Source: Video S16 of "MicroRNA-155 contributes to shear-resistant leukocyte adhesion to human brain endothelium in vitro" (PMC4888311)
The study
The authors change the level of microRNA-155 in a human brain endothelial cell line, hCMEC/D3, and film leukocyte cell lines passing over it under flow, with or without inflammatory cytokines.

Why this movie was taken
It belongs to the inhibitor experiments on endothelium treated with TNFα and IFNγ (1 ng/ml each, 24 h). THP-1 monocytic cells, labelled with the dye CMFDA (green), are drawn through a channel over an unlabelled hCMEC/D3 monolayer. The caption says the endothelium received anti-miR-155, but the next file has the same caption and the file order suggests this could be the scrambled anti-miR control; the treatment is therefore unsure. Single fluorescence (FITC) panel; the endothelium is not visible. Flow is 0.5 dyn/cm² for 5 min, then 1.5 dyn/cm² for 30 s. 10x objective, 40 images per min, 5.5 min in total, field 640 × 480 µm. No clock or scale bar. The yellow arrowheads are drawn on by the authors and are not signal.

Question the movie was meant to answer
How do THP-1 cells behave over this endothelium under low flow, and what happens to them when the flow is raised?

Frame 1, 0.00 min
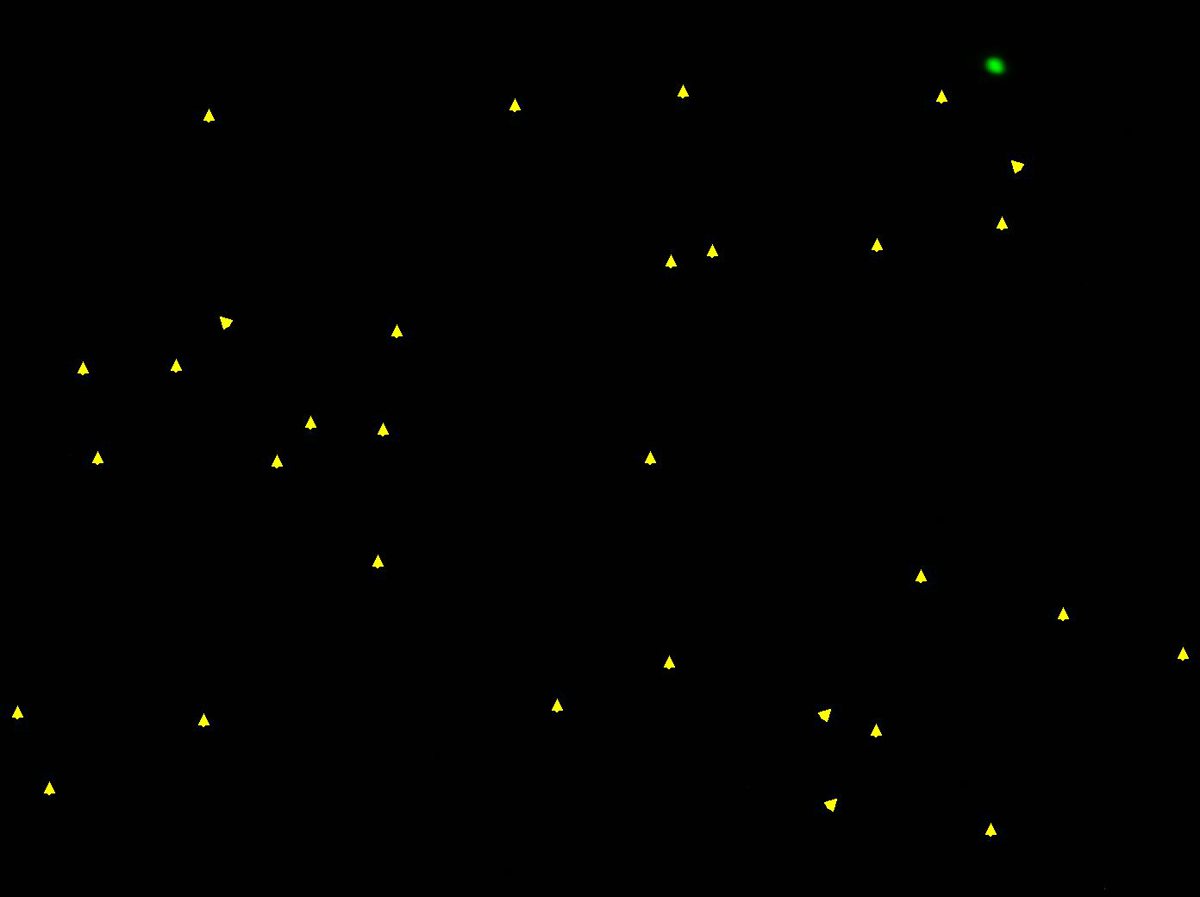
Two cell types meet here under flow: an unseen monolayer of human brain endothelium, and THP-1 monocytic cells, visible only because they carry CMFDA. In other work, TNFα and IFNγ make endothelial cells raise adhesion molecules such as VCAM-1 and ICAM-1 and secrete chemokines. Monocytes carry the matching integrins, VLA-4 and LFA-1. A passing cell is first slowed by brief, fast-breaking bonds, then arrests if its integrins become active and enough bonds form to balance the drag. miR-155 is known to rise in inflamed endothelium, so blocking it might change this capture, although whether this monolayer received the inhibitor or the control is unsure.

Low flow, 0.5 dyn/cm², gives cells time to form bonds; the later threefold rise in shear tests how strong those bonds are.

At this moment the endothelium is almost free of monocytes: a single labelled cell is in the field, and none sits at the authors' arrowheads, which probably mark where cells will be held later. That cell is compact rather than streaked. A free cell near the wall should cross the field in roughly a couple of seconds, so it may already be slowed or held, but one frame cannot separate arrest from a short exposure.

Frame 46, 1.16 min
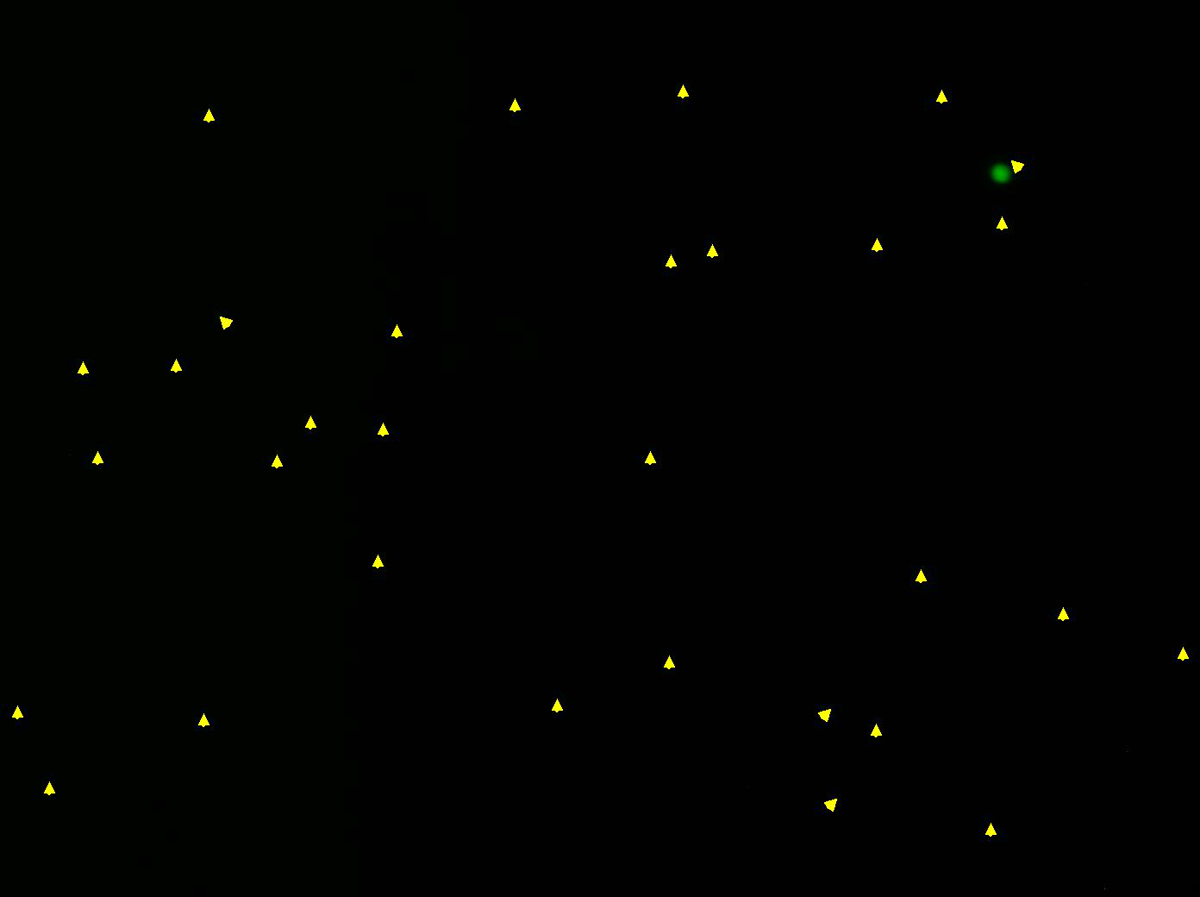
The THP-1 cell present at the start loses its first hold on the inflamed endothelium and is caught again downstream. It had not moved measurably for about 11 s, until 0.18 min, so it was truly held. At 0.21 min its place is empty, and a short trail starts just below it, on the same line, and ends in a bright spot about 50 µm downstream: this is almost certainly the same cell, released and braked again within about 1.5 s. A neighbour in the same exposure leaves a fainter, evenly lit trail about 135 µm long, then a second one about 335 µm further along the same path, so a free cell travels at roughly 220 µm/s. No moving cell was seen before this moment, so a start or surge of flow may have pulled the first cell loose.

The recaptured cell settles about 4 to 5 µm downstream by 0.39 min and only about 2 µm more by 1.16 min, less than its own diameter. Such abrupt braking and slight slippage probably reflect fast bond formation, with VLA-4 binding VCAM-1 and more bonds then taking up the load. The cell stays round, with no sign of spreading or crawling, and no second monocyte is captured.

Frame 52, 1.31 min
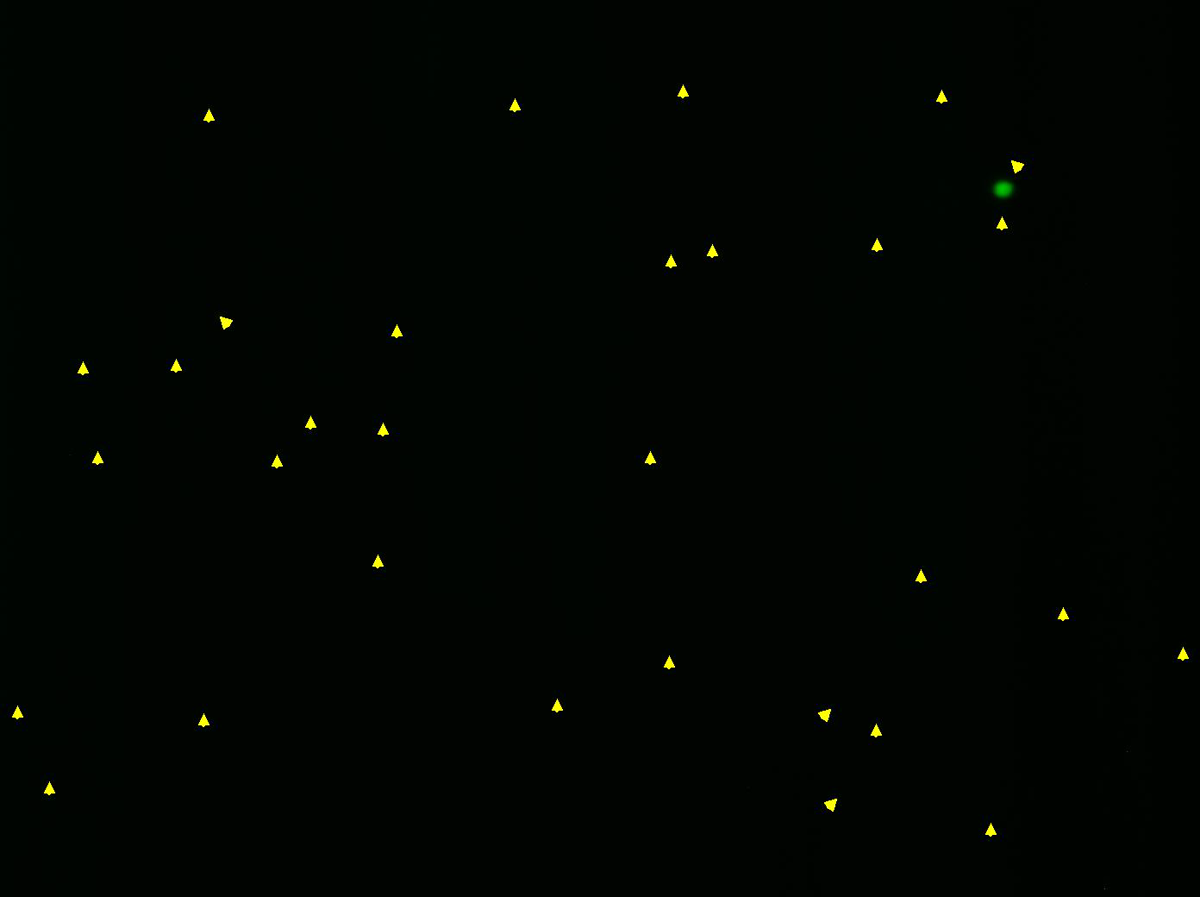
The THP-1 cell's hold on the inflamed endothelium partly gives way without letting go. It stays in place until 1.26 min, then shifts about 5 µm by 1.29 min and another 3 µm by 1.31 min. At roughly 2 to 3 µm/s, this is about a hundred times slower than free passage, so the cell is probably still tethered. It is also much too fast for typical monocyte crawling. The likeliest cause is that some load-bearing bonds fail and the cell pivots or rolls onto new ones; in rolling neutrophils, breaking a single load-bearing membrane tether makes the cell jump forward in this way (PMC4928115). Its brighter, slightly flattened outline fits a turn or a closer approach to the wall, though refocusing or a stage shift could mimic this, since no second cell provides a reference.

If the cell itself moved, its second hold lasted about a minute but remained reversible at low shear. The step points the same way as its earlier release, as drag would predict. No free cell passes in these seconds, and no new monocyte is captured.

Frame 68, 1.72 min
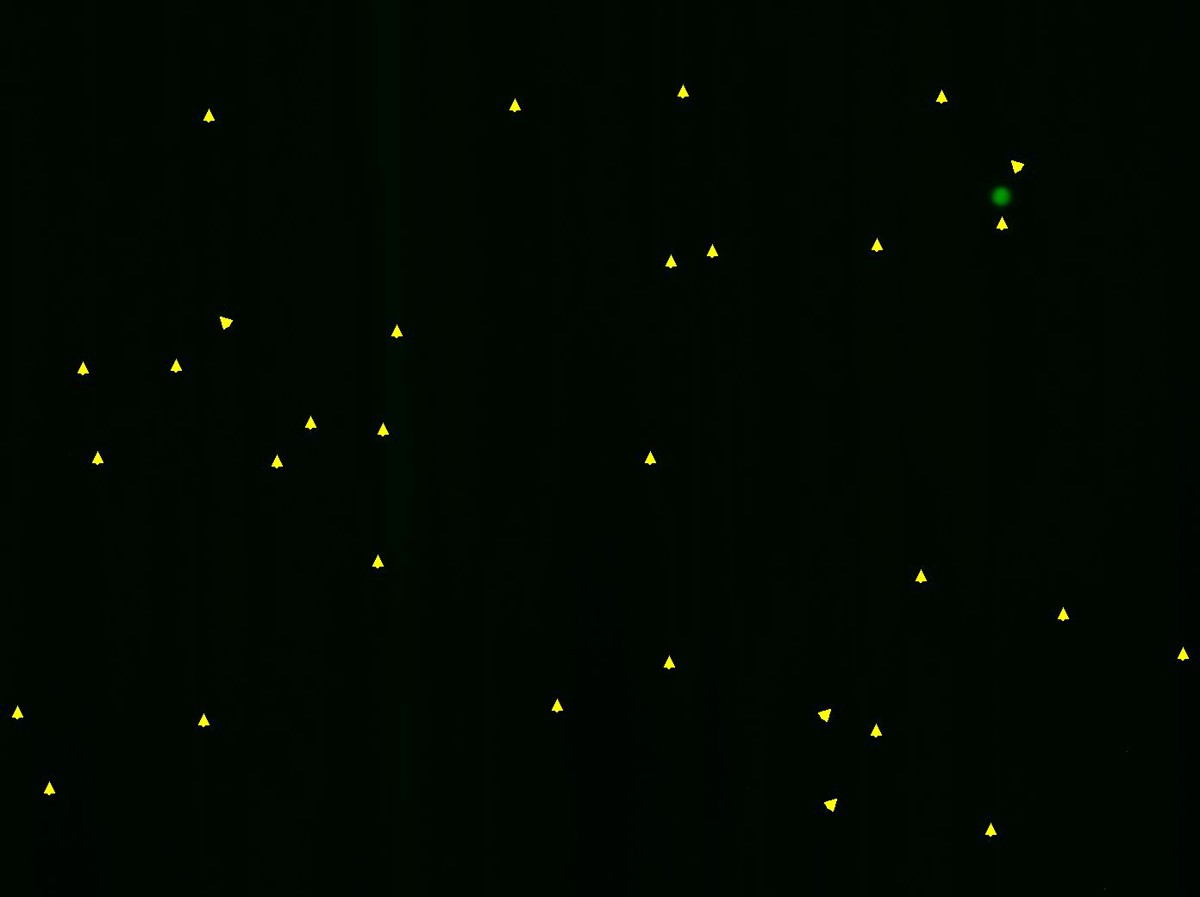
The THP-1 cell regains its hold on the inflamed endothelium after its brief slip. It moves another 2 to 3 µm by 1.39 min, then only about 1 µm more over the next 20 s, while its outline returns to round. Replacement bonds, probably VLA-4 on VCAM-1 and LFA-1 on ICAM-1, seem to have taken up the load again. This favours slipping or a partial roll onto new contacts over progressive detachment, and the cell shows no spreading or directed crawling. Its brightness falls back from the slip and then continues the slow fading it has shown since capture, which more likely reports bleaching or loss of CMFDA than a change in adhesion.

Faint, cell-wide trails at 1.59 and 1.72 min, with a slightly raised background, suggest that more labelled monocytes are now streaming past, too fast or too far from the wall to bind. If they are cells, their trails run along the same axis as the slip, supporting drag as its cause. Delivery may be rising, but no second cell is captured.

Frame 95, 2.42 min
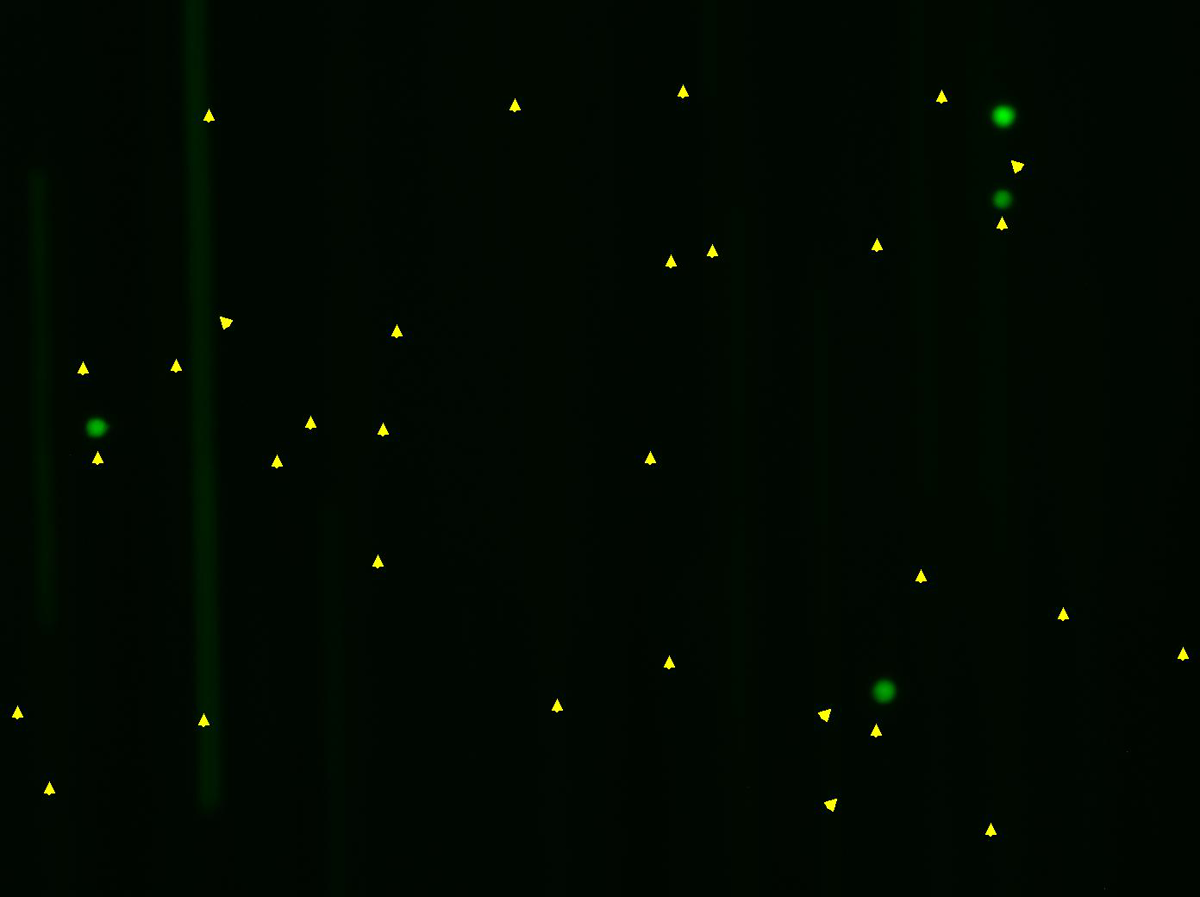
The inflamed endothelium now captures several monocytes almost at once. Three new THP-1 cells appear between 2.31 and 2.42 min, after more than two minutes with no new capture. They are compact and unstreaked, while free cells in the same exposure leave trails about 240 to over 400 µm long, so the three are at least strongly slowed. One of them brakes at the end of a short trail and slides about 12 µm in its first 1.5 s; the other two barely move between exposures. None has yet been held long enough to count as firmly arrested.

The sites lie hundreds of micrometres apart, so a local adhesive patch is unlikely. Trails become more frequent over this interval, from almost none to several per exposure, so the burst probably reflects more monocytes reaching an endothelium that was already adhesive; new adhesion-molecule synthesis would take hours. The sliding newcomer sits about 45 µm upstream of the first cell, too far for direct cell-to-cell capture.

The first cell has crept only about 2 µm in 42 s and remains round, so its renewed hold is stable at low shear.

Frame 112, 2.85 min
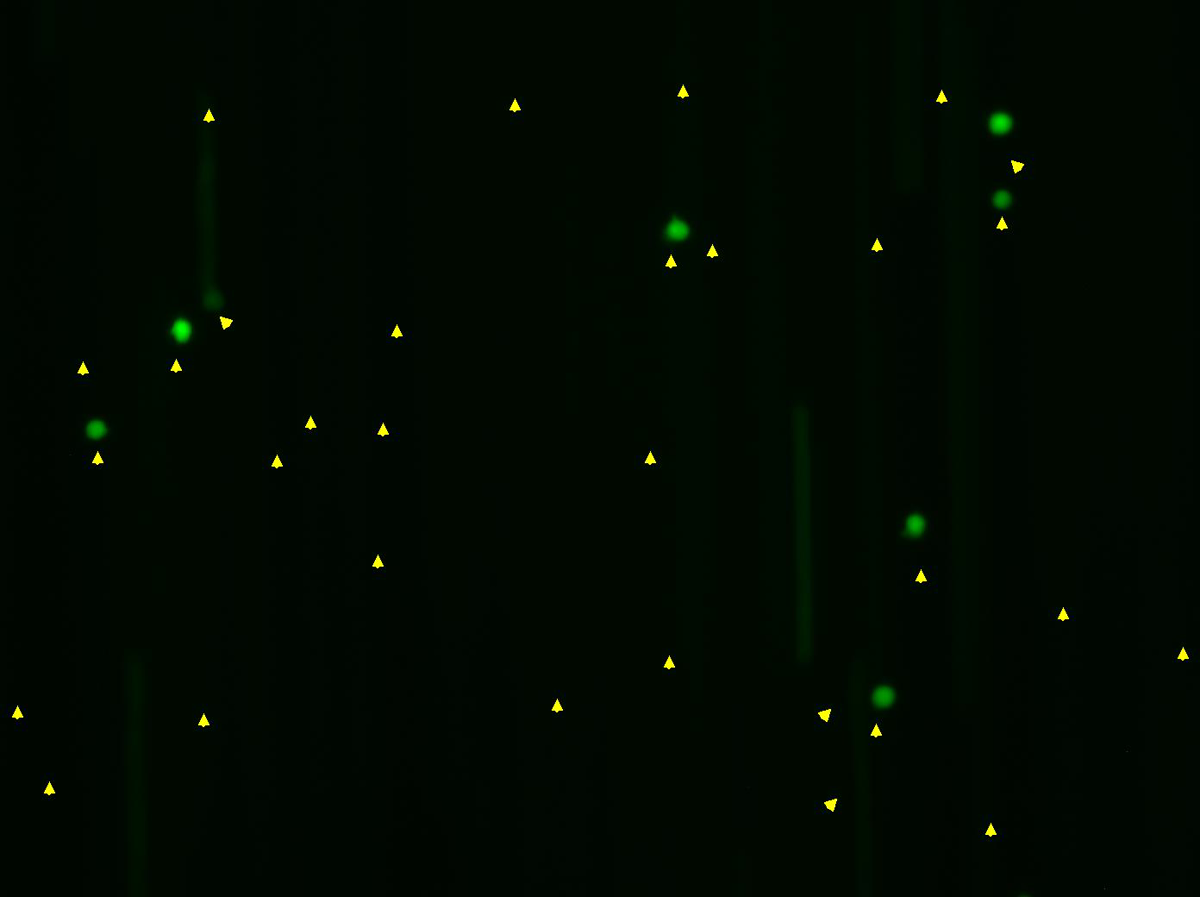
The inflamed endothelium is now accumulating monocytes by adding captures while keeping the ones it can be seen to hold. The three newcomers from the previous frame do prove held: over 26 s they creep only about 1 to 4 µm downstream, and the first cell does not measurably move.

A fifth THP-1 cell shows capture in stages. At 2.49 min a trail ends in a bright spot; what is probably the same cell lies about 35 µm downstream by 2.52 min, then stays put. This fits transient bonds slowing it before integrins such as VLA-4 hold it. Its small upstream point may be membrane stretched against drag. A sixth cell has held since 2.72 min. A seventh appears at 2.80 min and slides about 8 µm in its first 1.5 s, so its hold is still forming. Just upstream of the sixth, another cell is braking.

Not every contact succeeds: a cell slowed to a short smear at 2.57 min is gone by 2.62 min. Another, compact beside the downstream border at 2.52 min, slips across that border within seconds, so its fate is unknown. Capture therefore seems to depend on whether enough bonds form within seconds, while frequent trails show that delivery continues.

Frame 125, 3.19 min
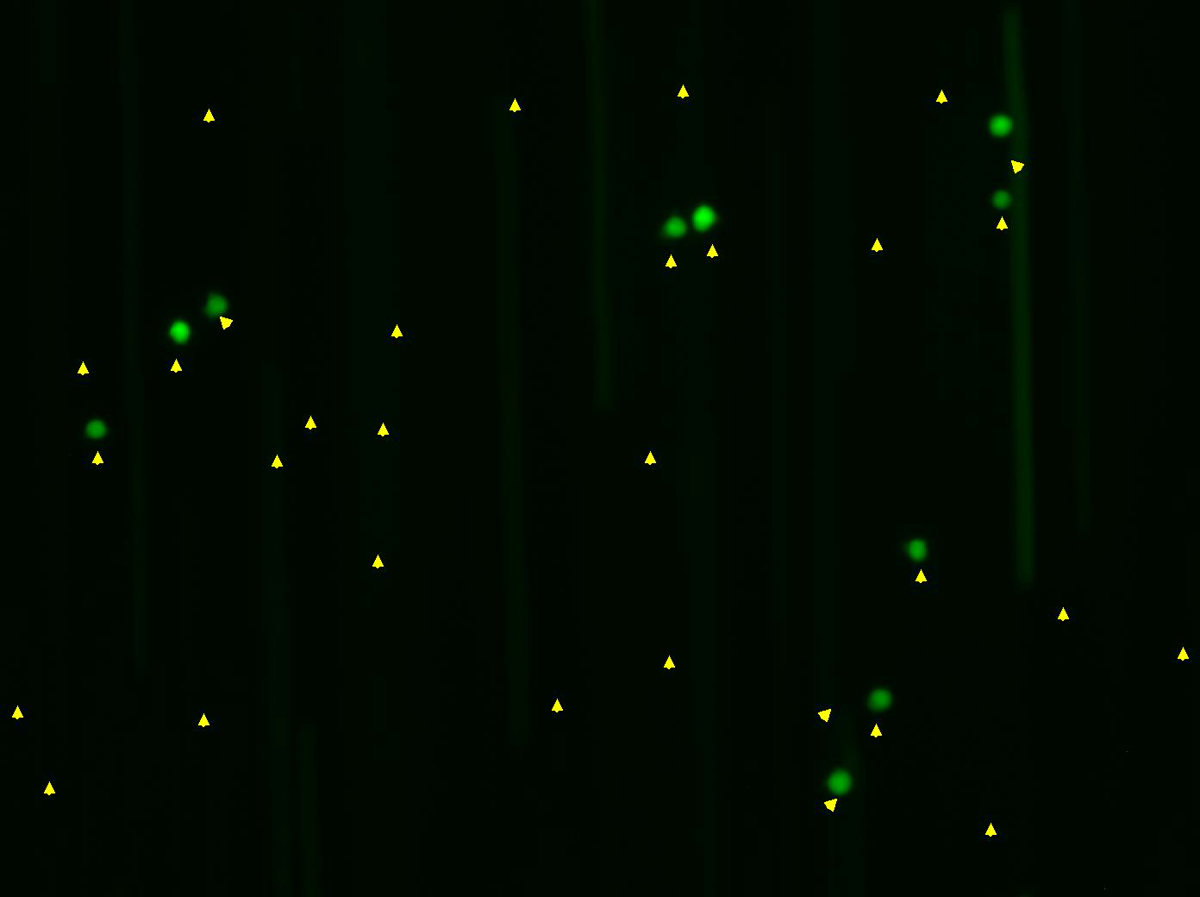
The inflamed endothelium is still gaining THP-1 cells without losing any, rising from seven to ten compact cells while flow is low. The braking cell beside the sixth is held by 2.90 min and stays put, so braking became arrest within seconds. A ninth ends its trail at 3.06 min, slides about 6 µm in 1.5 s and then barely moves; a tenth has just appeared and is untested.

Adhesion remains adjustable: the seventh cell, whose hold was still forming, slips about 13 µm further downstream between 2.85 and 3.08 min, at about 1 µm/s, then holds. Its neighbours stay nearly still, which rules out a stage shift. Probably its bonds failed at the trailing side and re-formed ahead, a slow roll ending in stronger integrin attachment. The small side projection it carried fades as it settles, and could have been a membrane tether.

The tenth cell lies about 16 µm from the fifth, nearly touching it. Capture helped by an already bound monocyte is possible, but chance or a locally adhesive endothelial cell would look the same.

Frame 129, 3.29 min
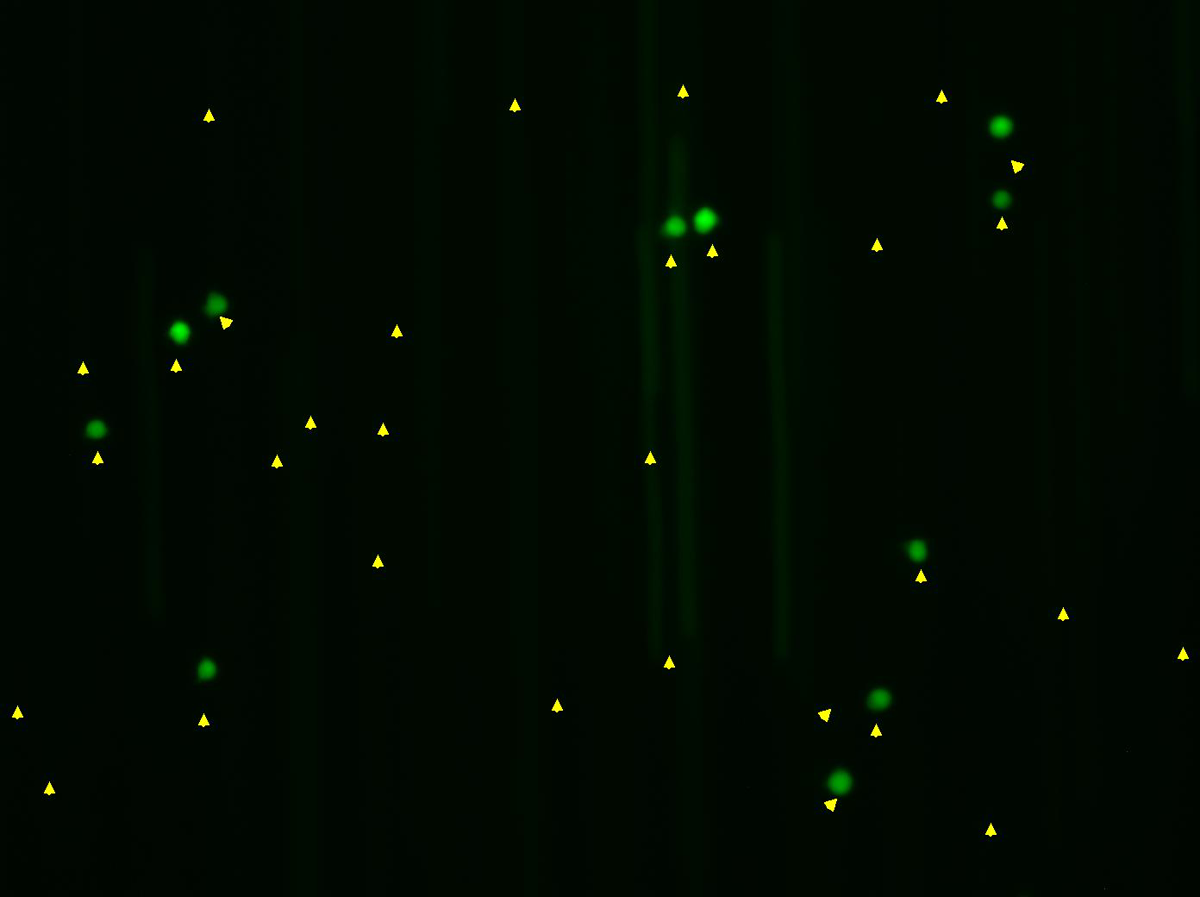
The inflamed endothelium catches an eleventh THP-1 cell at low flow and keeps the other ten. The newcomer is absent at 3.24 min, appears as a compact cell at 3.26 min, and lies about 6 µm downstream 1.5 s later. At roughly 4 µm/s it is slowed far below free cells, whose trails reach about 225 µm within one exposure, but it is not yet arrested. It is probably rolling or slipping on short-lived bonds, with integrins such as VLA-4 still to take up the load. It also stops short of its arrowhead, so it may slip further.

The tenth cell stays beside the fifth through these 6 s, so its capture is now supported, with at most about 1 µm of creep in the pair. Two free cells pass along or close to this pair's path without braking. Bound monocytes therefore do not reliably catch followers, although those cells may be travelling too far above the wall to touch.

